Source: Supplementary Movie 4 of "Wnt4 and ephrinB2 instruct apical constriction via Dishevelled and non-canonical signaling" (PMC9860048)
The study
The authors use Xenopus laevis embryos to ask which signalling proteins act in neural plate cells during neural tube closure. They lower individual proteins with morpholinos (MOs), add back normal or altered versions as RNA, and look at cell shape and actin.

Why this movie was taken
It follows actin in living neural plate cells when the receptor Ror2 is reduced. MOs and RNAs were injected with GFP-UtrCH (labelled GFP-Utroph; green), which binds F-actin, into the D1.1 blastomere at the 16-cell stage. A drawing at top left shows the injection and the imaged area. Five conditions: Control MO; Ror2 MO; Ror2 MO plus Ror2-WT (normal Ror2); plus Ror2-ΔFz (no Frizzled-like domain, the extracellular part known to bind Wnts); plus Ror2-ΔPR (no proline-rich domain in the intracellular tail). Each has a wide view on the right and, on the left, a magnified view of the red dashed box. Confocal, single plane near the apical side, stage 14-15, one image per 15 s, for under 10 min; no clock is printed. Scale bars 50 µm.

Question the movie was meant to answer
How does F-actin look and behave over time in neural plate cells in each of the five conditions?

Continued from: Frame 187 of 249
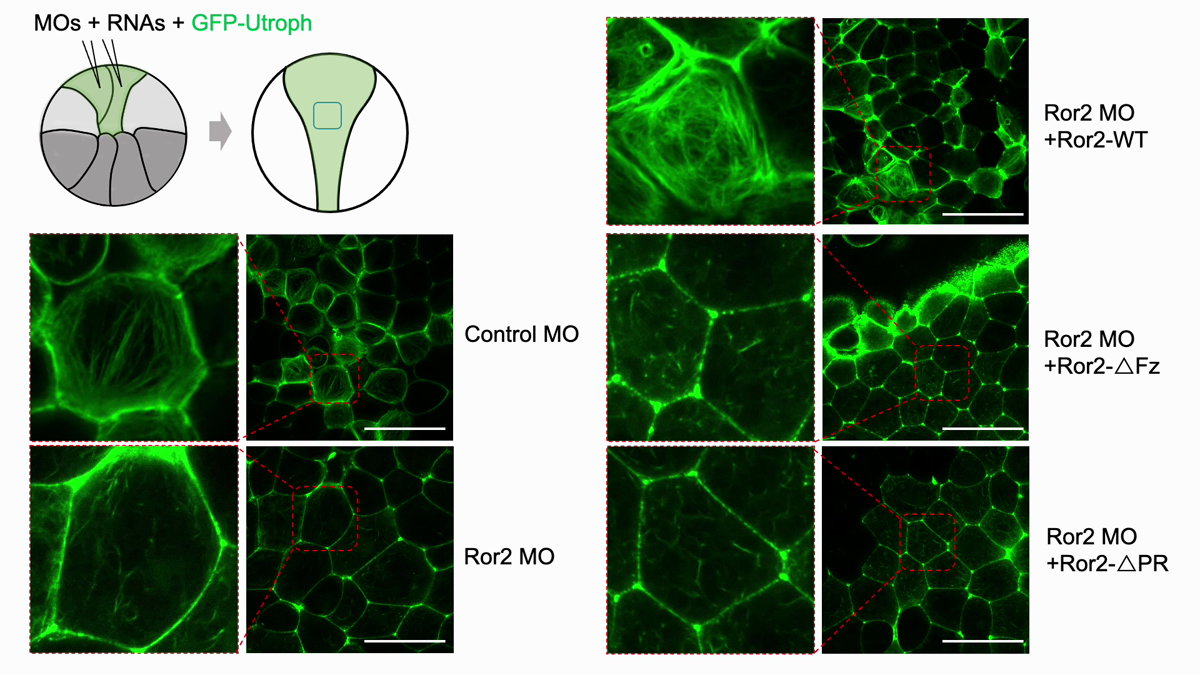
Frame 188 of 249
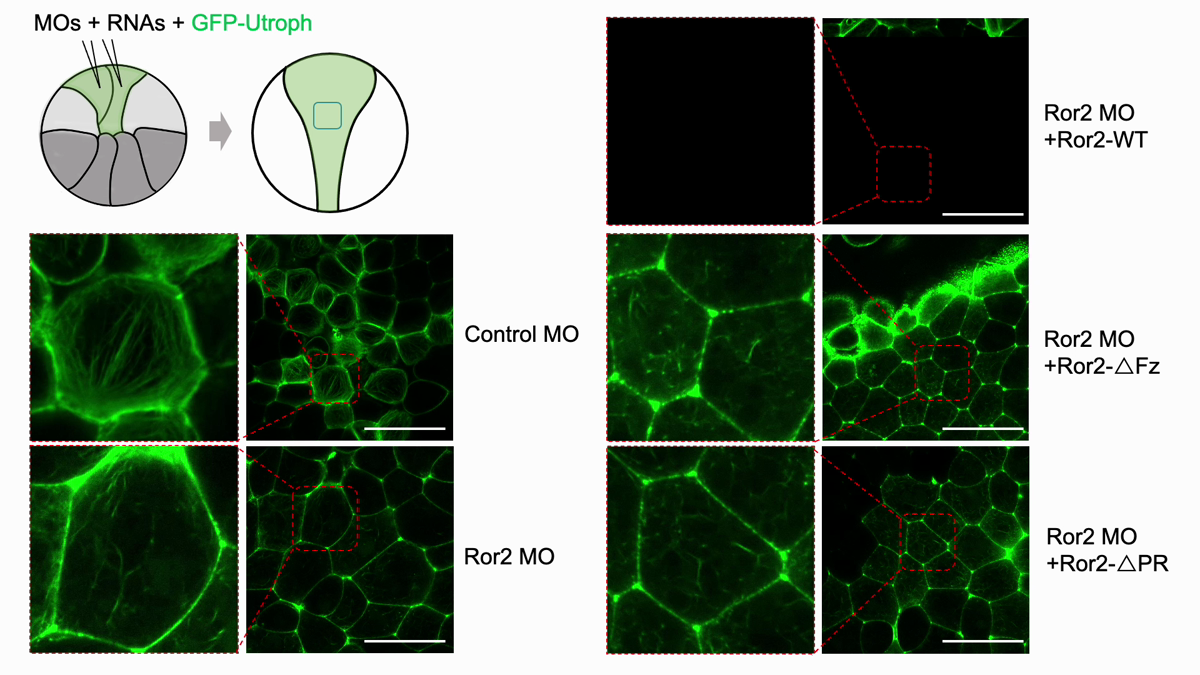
The Ror2-WT cells have not lost their actin. The recording of this condition has ended on an incomplete scan, with only a strip of normal junctions at one edge, so it says nothing about the rescue at this moment.

In the other four conditions, this step is a single 15 s image, which shows how fast a loose filament can move. The rod in the middle of the ΔFz apex, straight one image earlier, is now bent and turned to a steeper angle, while the surrounding vertices hold their places. A filament held taut at both ends should not swing like this, so the rod is probably slack and pushed about by cortical flow or by uneven myosin pulls, though a replacement filament could look the same. Around it, short filaments and dots change pattern, as they do in the ΔPR cell. The Ror2-depleted cell's thin, winding filament shifts its shape but stays in place, so not every unanchored filament moves this much. The control bundles keep their directions and junctional ends over the same step.

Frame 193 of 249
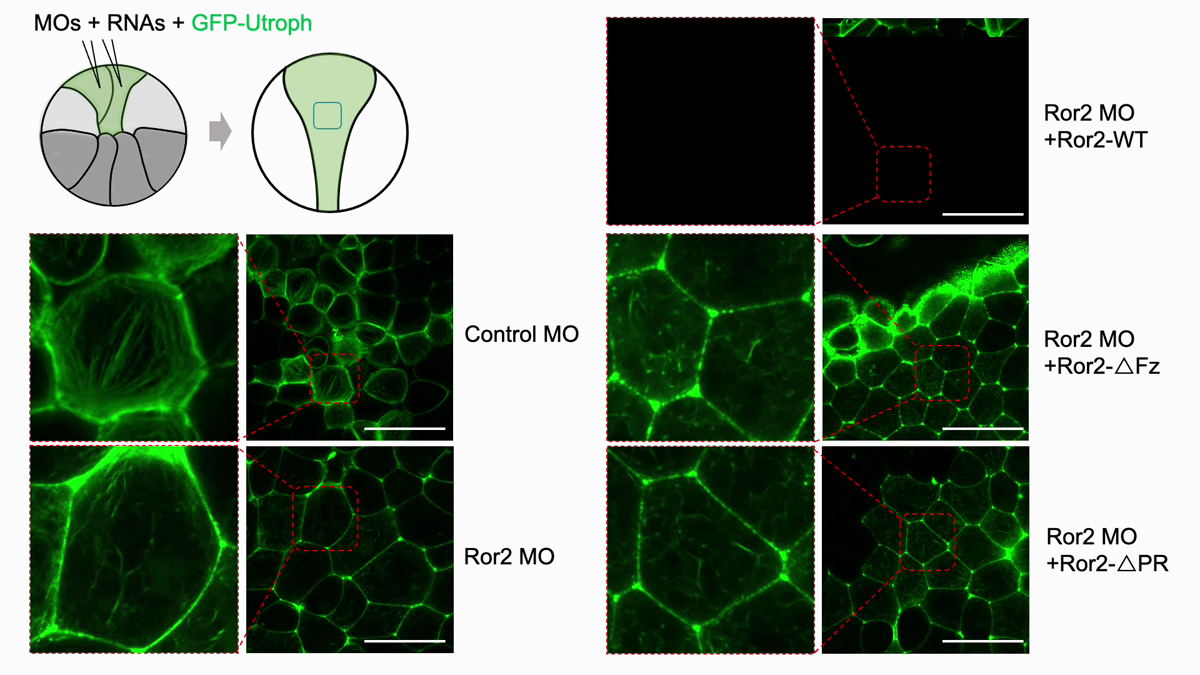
The cells show no detectable change in any condition. The ΔFz rod keeps its bent shape, the winding filaments of the Ror2-depleted cell keep their positions, and the control bundles keep their spacing. Since these loose filaments moved visibly in the previous step, the movie is almost certainly still showing the same 15 s image, so this stillness is not evidence that the actin has stabilised. The Ror2-WT recording remains ended.

The held image does qualify one earlier point about the Ror2-depleted cell. Beside its thickest junctional actin, short filaments point from the junction into the apex, while the mid-apical ones wind and seem to fork without reaching a border. Some filaments may therefore still attach to, or grow from, junctions at one end. What this cell visibly lacks is the control's array of straight bundles spanning the apex, which would probably be needed to carry tension across it.

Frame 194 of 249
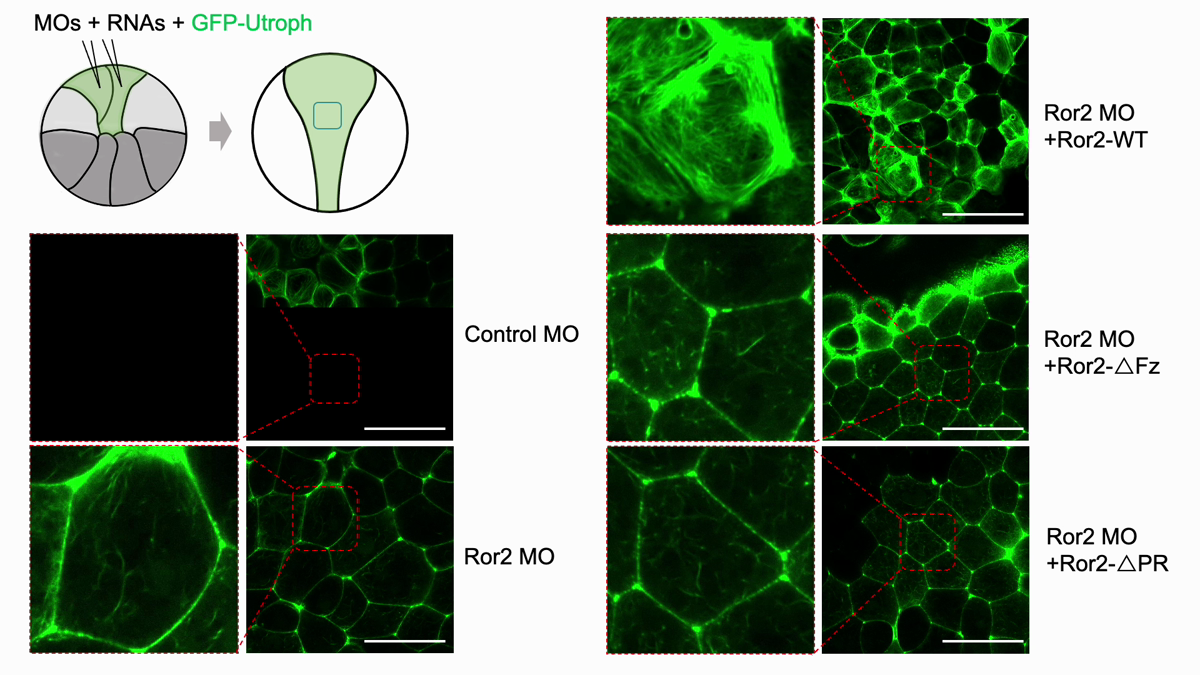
The ΔFz cell's mid-apical rod straightens and swings to a shallower angle in what is probably one 15 s step, after having bent and steepened in the previous one. Its surrounding vertices barely move, and it still reaches no junction. This back-and-forth strengthens the view that it is a slack filament moved by local cortical flow or uneven pulls rather than held taut at both ends, although replacement or a slight focus change could look similar. Short filaments and dots around it, and in the ΔPR cell, also change pattern. The Ror2-depleted cell keeps its curved mid-apical filament while finer pieces beside it shift, again with no spanning array.

The Ror2-WT cell shows dense mesh and thick cables again, but its recording has almost certainly looped to its first image, so this is not recovery of actin. The control recording now stops on a partial scan, which says nothing about its bundles.

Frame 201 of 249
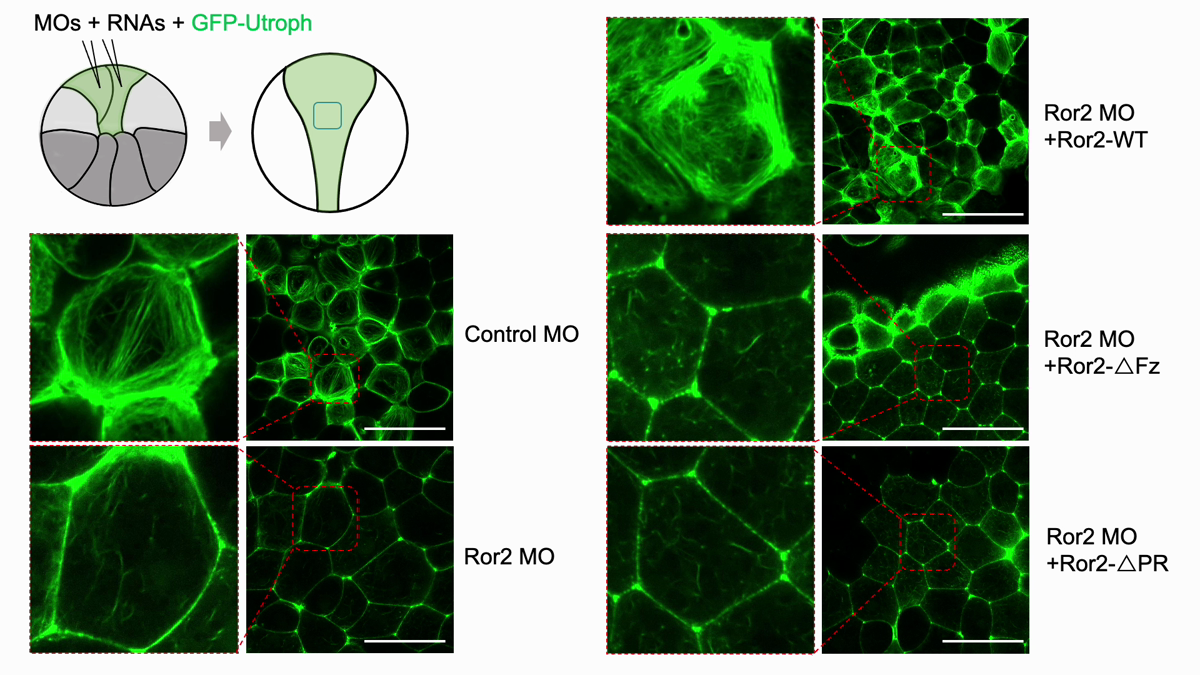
The control cell's bundles have not reassembled: its recording has almost certainly restarted, like the Ror2-WT one. The apex again shows the few thick bundles, converging toward one junctional corner, that earlier gave way to a finer fan, and the whole field has returned to its starting brightness. From here, differences between panels no longer reflect matched elapsed times.

The other cells held still and then changed in a single step, probably one 15 s image. In the Ror2-depleted cell, the curved upper part of the mid-apical filament unfolds into a sharper bend while its lower part, the vertices and the thick junctional actin hold their places. The filament is therefore reshaped rather than lost, as expected of one that is long-lived but not pulled straight. Short filaments and dots in the ΔFz and ΔPR cells also rearrange between nearly stationary vertices, without joining into an array.

Over its own comparable step, the Ror2-WT cell changes only fine strands inside its mesh and keeps its thick cables, so its network is again the more persistent from one image to the next. No apex visibly constricts.

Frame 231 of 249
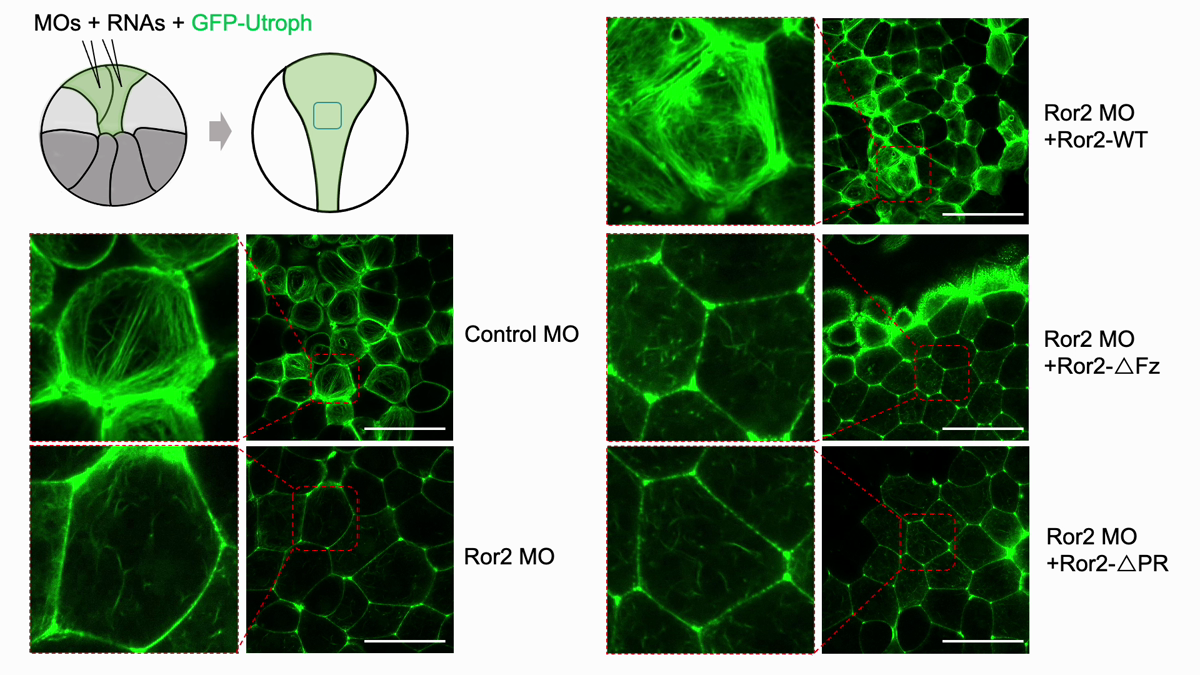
The ΔFz cell loses its mid-apical rod: over two or so images it bends, shortens and breaks into a small star of fainter pieces with a wavy thread leading away, while the surrounding vertices hold their places, as expected of a filament with few crosslinks and no end anchorage. It had lasted more than two minutes. A new curved filament then appears beside one vertex and runs into the same apex, so a filament may attach to, or grow from, the border at one end without spanning the cell.

The stippled actin at the edge of the ΔFz patch stays and still narrows the edge cells' interiors, and the vertices keep drifting slowly, so the recording continues without a jump.

The Ror2-depleted cell keeps its winding, forked filament and the ΔPR cell several curved filaments mid-apex plus a bright one near a vertex, none of them spanning. At the side of the ΔPR patch, the enlarged bright vertex also persists. The control bundles and Ror2-WT mesh are replaying earlier rearrangements, so they add no independent evidence. No apex visibly constricts.

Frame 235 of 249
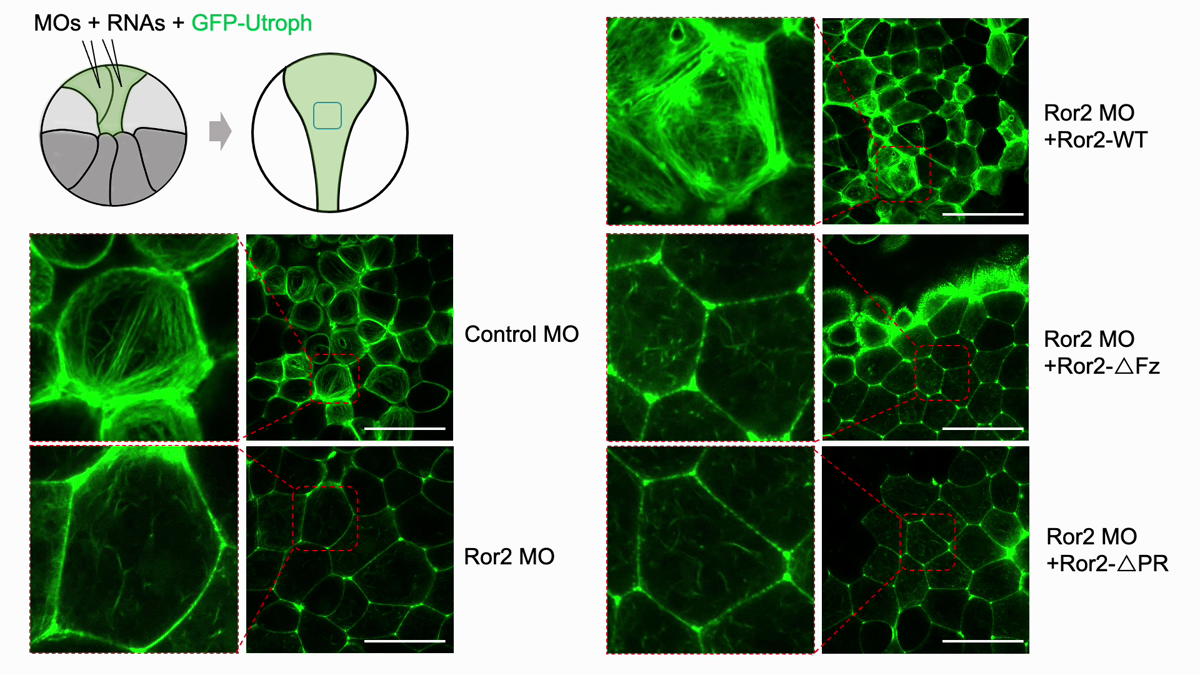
The cells show no clear rearrangement in this interval. The winding mid-apical filaments of the Ror2-depleted cell, the scattered pieces in the ΔFz apex and the curved filaments clustered in the ΔPR apex all keep their positions, and their junctions and vertices stay in place. Filaments like these changed visibly from one 15 s image to the next earlier on, so the movie is probably still holding one image in these panels. Their stillness is not evidence that the actin has become crosslinked or anchored.

At most, the control cell shifts a few fine strands among its central bundles, which stay attached to the junctional cables. The Ror2-WT cell keeps its dense mesh and thick cables. Both recordings are probably replaying earlier images, so this persistence adds no new support for the rescue, and no apex constricts.

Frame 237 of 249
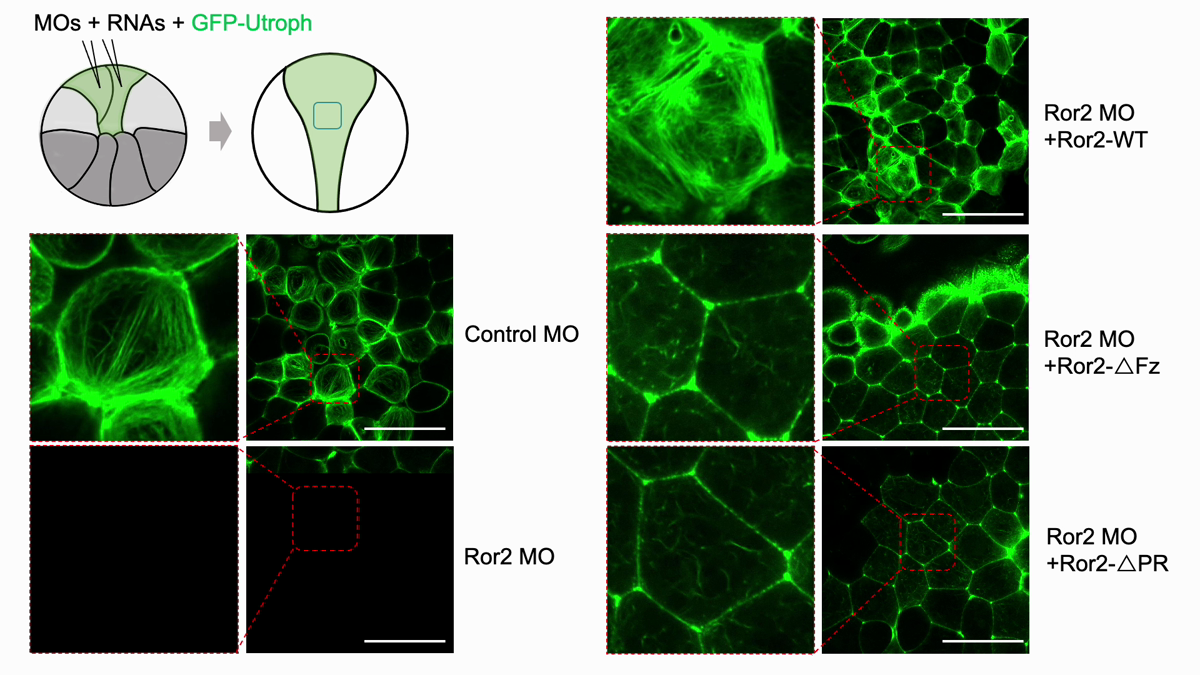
The Ror2-depleted cells have not lost their actin. Their recording has ended on an incomplete scan, as the Ror2-WT and control recordings did earlier, and the strip that was captured still shows thin junctions and a bright vertex where they were before. Across its 9.5 min of usable images, the magnified depleted cell kept its junctions and at least one long, winding, forked filament mid-apex, exchanged short pieces around it, and never built an anchored array across its apex or visibly shrank. This fits a defect in bundling or anchoring actin rather than in making it or in keeping single filaments, although the movie shows neither myosin nor tension directly.

In the other conditions, probably one 15 s step has passed. The ΔFz and ΔPR cells shift their short, curved filaments slightly between stationary vertices, again without linking them together. The control bundles are unchanged and stay anchored, and the Ror2-WT cable strands separate slightly, but both are replayed images and add no independent evidence.

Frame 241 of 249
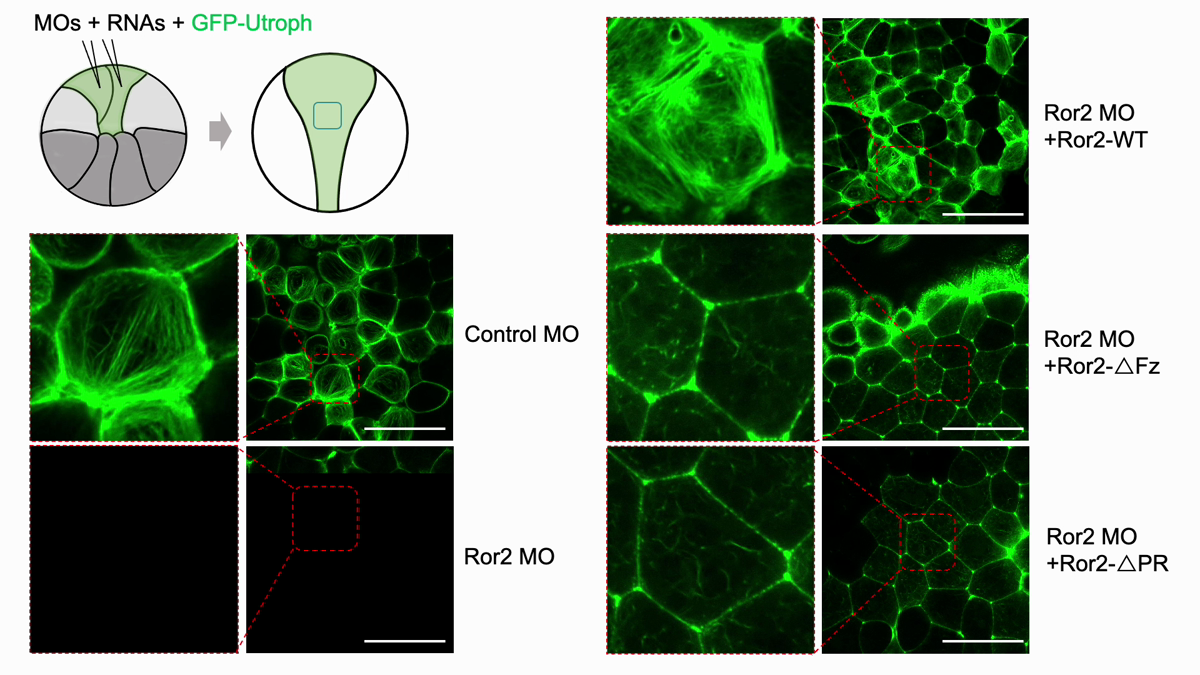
The control cell makes the only visible change, a small one: over probably one 15 s image, the central bundles shift their spacing and some of the fine strands beside them are rearranged. The bundles keep their direction across the apex and their ends at the junctional cables, and the apical outline does not shrink. An array crosslinked along its length and held at both ends could exchange or slide individual filaments in this way without coming apart. This recording is probably a replay, however, so it illustrates that behaviour again rather than adding new evidence.

The Ror2-WT mesh and cables, and the short, curved filaments of the ΔFz and ΔPR cells, keep their positions. Those loose filaments moved from image to image earlier, so these panels are probably holding one image, and their stillness does not mean the actin has stabilised. The Ror2-depleted recording remains ended.

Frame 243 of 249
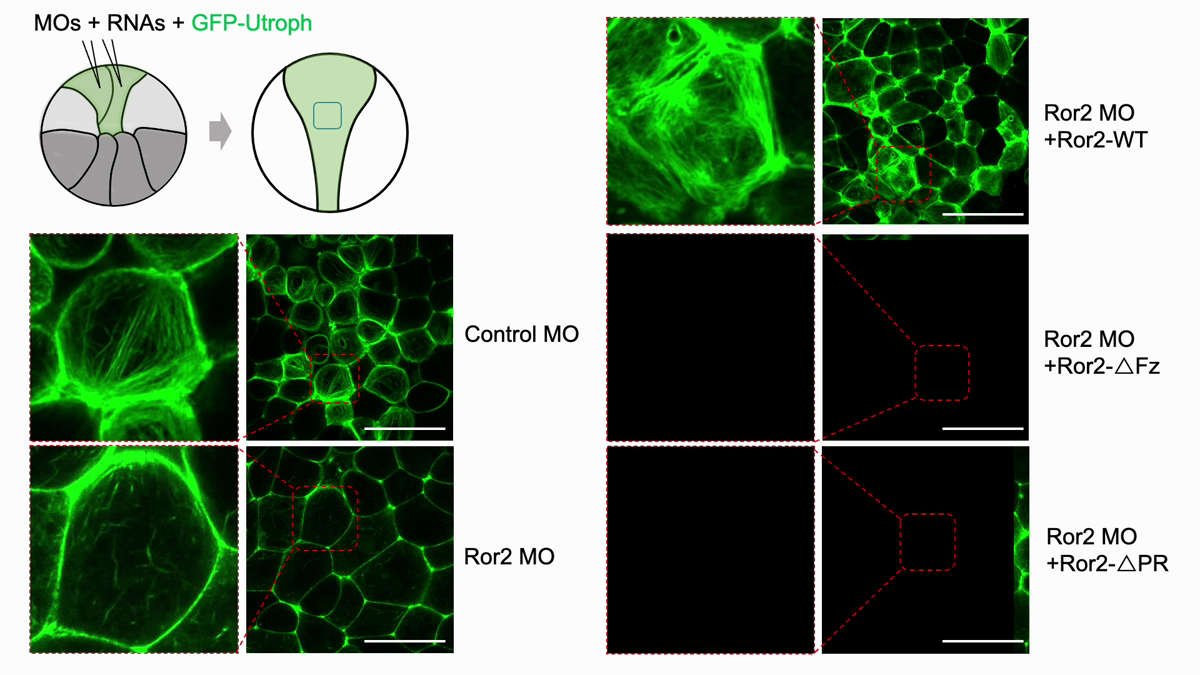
The ΔFz and ΔPR cells have not lost their actin: both recordings have ended on incomplete scans, with a narrow strip of ΔPR junctions still captured at one edge. Through 9.75 min of usable images, both mutants kept beaded junctions and bright vertices, with sparse, curved medial filaments but no array across the apex. In ΔPR some of these filaments lasted for minutes, and in ΔFz one rod formed, moved about and broke up. That fits each domain being needed to bundle or anchor apical actin, although receptor levels are not shown.

The Ror2-depleted cell is visible again, with winding and scattered filaments inside thin junctions and thicker actin along one border, almost certainly because its recording has looped rather than because actin recovered. The replayed Ror2-WT mesh shifts only in fine strands, the replayed control bundles stay as they were, both remain anchored, and neither apex shrinks.

